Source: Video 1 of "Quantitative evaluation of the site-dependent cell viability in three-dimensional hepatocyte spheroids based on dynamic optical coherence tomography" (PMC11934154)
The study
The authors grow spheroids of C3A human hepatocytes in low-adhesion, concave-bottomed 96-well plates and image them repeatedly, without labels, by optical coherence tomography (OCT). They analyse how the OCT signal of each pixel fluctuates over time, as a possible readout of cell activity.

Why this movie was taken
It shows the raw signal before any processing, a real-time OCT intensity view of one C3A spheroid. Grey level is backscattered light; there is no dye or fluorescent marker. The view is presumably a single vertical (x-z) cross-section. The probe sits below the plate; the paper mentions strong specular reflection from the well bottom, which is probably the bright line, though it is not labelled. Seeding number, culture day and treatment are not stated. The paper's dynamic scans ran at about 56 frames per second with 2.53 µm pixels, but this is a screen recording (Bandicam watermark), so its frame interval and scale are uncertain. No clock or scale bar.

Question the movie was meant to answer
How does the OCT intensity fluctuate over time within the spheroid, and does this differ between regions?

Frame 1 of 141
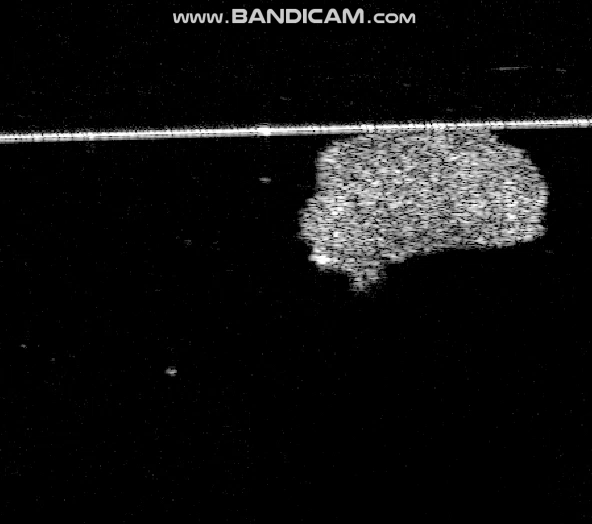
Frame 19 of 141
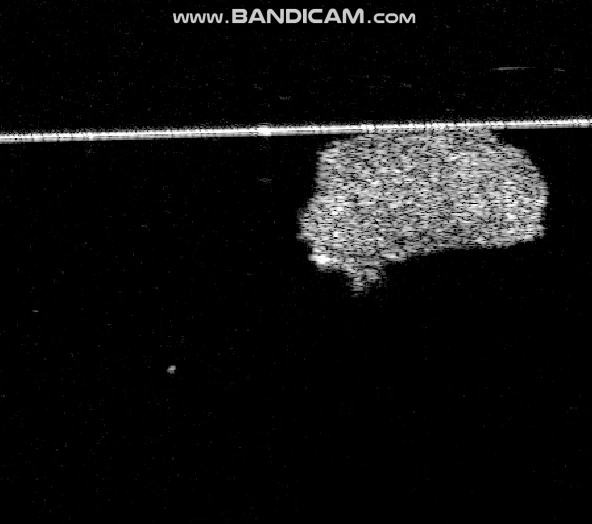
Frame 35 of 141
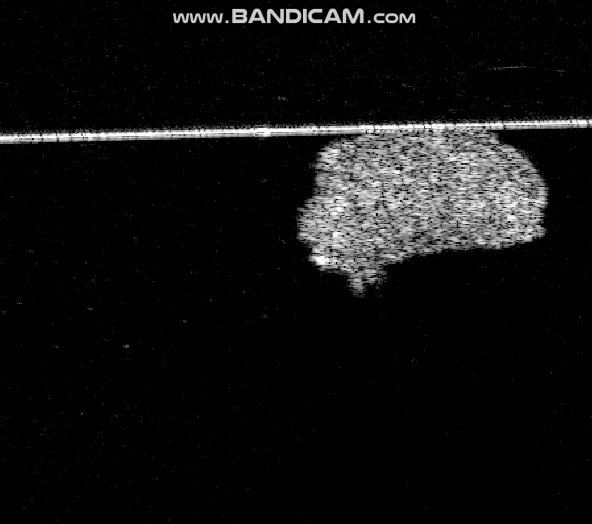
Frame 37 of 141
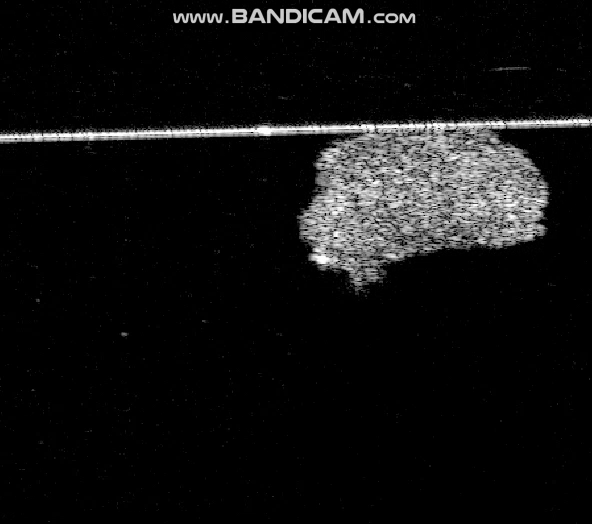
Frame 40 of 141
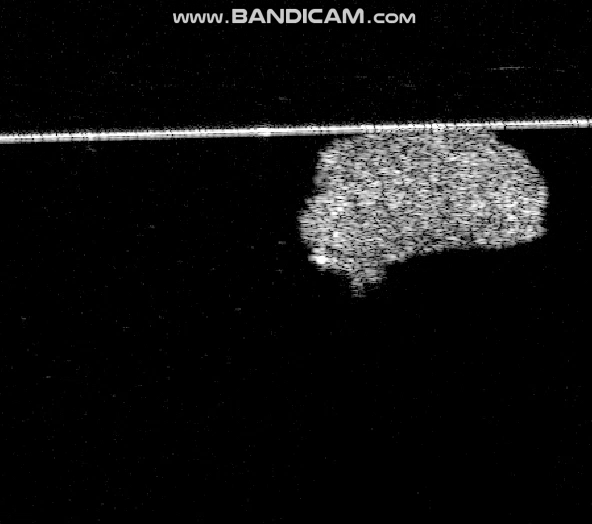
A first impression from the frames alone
Outer cells change their echoes more than inner cells once motion of the whole sample is removed. Measured earlier from the frames: with variation tied to floor position removed, the grain varies by about 18-24 grey levels in parts of the rim and 14 in the core. The rim exceeds the core 1.2- to 1.6-fold among grains of equal brightness. Established: multiple scattering along longer tissue paths tends to speed apparent decorrelation with depth, so this bias would not by itself make an interior quieter. Inference: outer hepatocytes have more mobile organelles because they are better supplied, or they are less tightly confined. Slight rotation or bending of the aggregate would also displace the rim more than the centre. The contrast is visible in raw intensity before any dynamic processing, but one section of one spheroid cannot assign it to metabolism.

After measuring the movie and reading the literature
Outer spheroid layer flickers more than its core
In this one label-free movie of a liver-cell ball, echoes from the outer layer change nearly twice as much as those from the core even after sample shake is removed, which the paper itself already says of this video.

A ball of liver cells is fed from its surface, so its outer cells are expected to stay busy while the middle starves. The first reader saw echoes change more in the outer layer than in the core. The test that would settle the cause, the same amplitude map in fixed cells, cannot be run: no such movie is deposited, and this section was not stained.

The observation holds, in one section of one spheroid. Only 81 of 141 frames are distinct, and a floating particle drifts and resets: a short clip is replayed, so amplitudes can be measured but speeds cannot. With the 0.2-pixel shake removed, grain varies by about 24 grey levels near the medium-facing surface and 14 in the core. All 40 rim tiles exceed the core median, though only 24 exceed the highest core tile. All 43 frame pairs taken at the same position show more change in the rim. The rim exceeds the core in 10 of 10 brightness bins at matched rows, from 1.2-fold to 2-fold. The side resting on the floor is as quiet as the core, so the layer is not a complete ring.

In-plane movement does not explain it. A frozen image given the measured shifts plus noise yields 1.00 against a real 1.79, and measured rotation is about a tenth of what would be needed. Rim and core do share a common pattern of change; removing 16 shared components leaves about 1.7. Tilt out of the plane is not excluded. Depth is a poor explanation, because flanks and core differ at the same rows.

The best explanation, inferred, is a viable outer layer with mobile contents around a low-activity interior. The paper's fixed spheroids show uniform mean frequency, and staining finds central dead cells in others. Against it, those controls map frequency, not amplitude; a fixed spheroid's averaged trace still swings several decibels; and low-activity zones elsewhere often reach the surface farthest from the probe.

None of this is new. The paper says of this very video that outer cells have lower frequency 'but the activity magnitude was higher', and Fig. 2 maps apparently the same spheroid with an active rim. Videos 2 and 3 show such layering as processed maps. A high-variance shell was published for breast tumour spheroids in 2021; colon tumour spheroids can show the reverse. What remains is a modest robustness check and a warning about frame order.

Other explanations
1. In-plane rotation or bending as main cause, about 3%. Synthetic rotation reaches 1.6 only at 0.003 rad; the measured value is about 0.0003 rad, and 0.001 rad gave 1.20. Against dismissal: the left rim follows the centre less well in x (slope 0.77; difference 0.10 px SD), so slight local deformation exists; local registration keeps the ratio.
2. Out-of-plane sway, tilt or slow drift, about 10%. For: rim and core share frame-to-frame similarity (r = 0.94) and the first component holds 23% (rim) and 20% (core) of the residual; replayed clip time could produce this too. Against: the ratio stays near 1.7 without shared modes. Out-of-plane tilt was not testable.
3. Brightness, display or noise bias, about 4%. Against: 10 of 10 brightness bins and the shift-plus-noise control of 1.00.
4. Depth or multiple scattering, about 3%. Against: flanks differ from core at the same rows and the surface farthest from the floor is also active.
5. Looser confinement without metabolic difference: a variant of the best explanation, not separable here.

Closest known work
PMC11934154 (source, opened): same movie and same claim; lacks the motion-corrected, brightness-matched ratio. PMC8606131 (opened), the nearest outside paper: MCF-7 spheroid with high log-intensity variance in the outer shell and low in the core, compared with live/dead staining; other cell type and metric. PMC10505213 (opened): same in MCF-7, but opposite variance pattern in HT-29, so an amplitude rim is not general across cell types. PMC10918170 and PMC11223688: not opened, seen in search only. Left as new: only a robustness check on one spheroid and the replayed-frame caveat.

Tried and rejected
Whole-frame affine registration diverged and was discarded. Reading times from display order was rejected because frames recur and particle positions reset. Seriation gave a plausible one-dimensional order, but clip time and out-of-plane sway could not be separated, so no frequency claim is made. Static texture plus shift, rotation, brightness and depth were tested and do not account for the ratio. A claim of complete separation between rim and core tiles was rejected: only 24 of 40 rim tiles exceed the highest core tile.

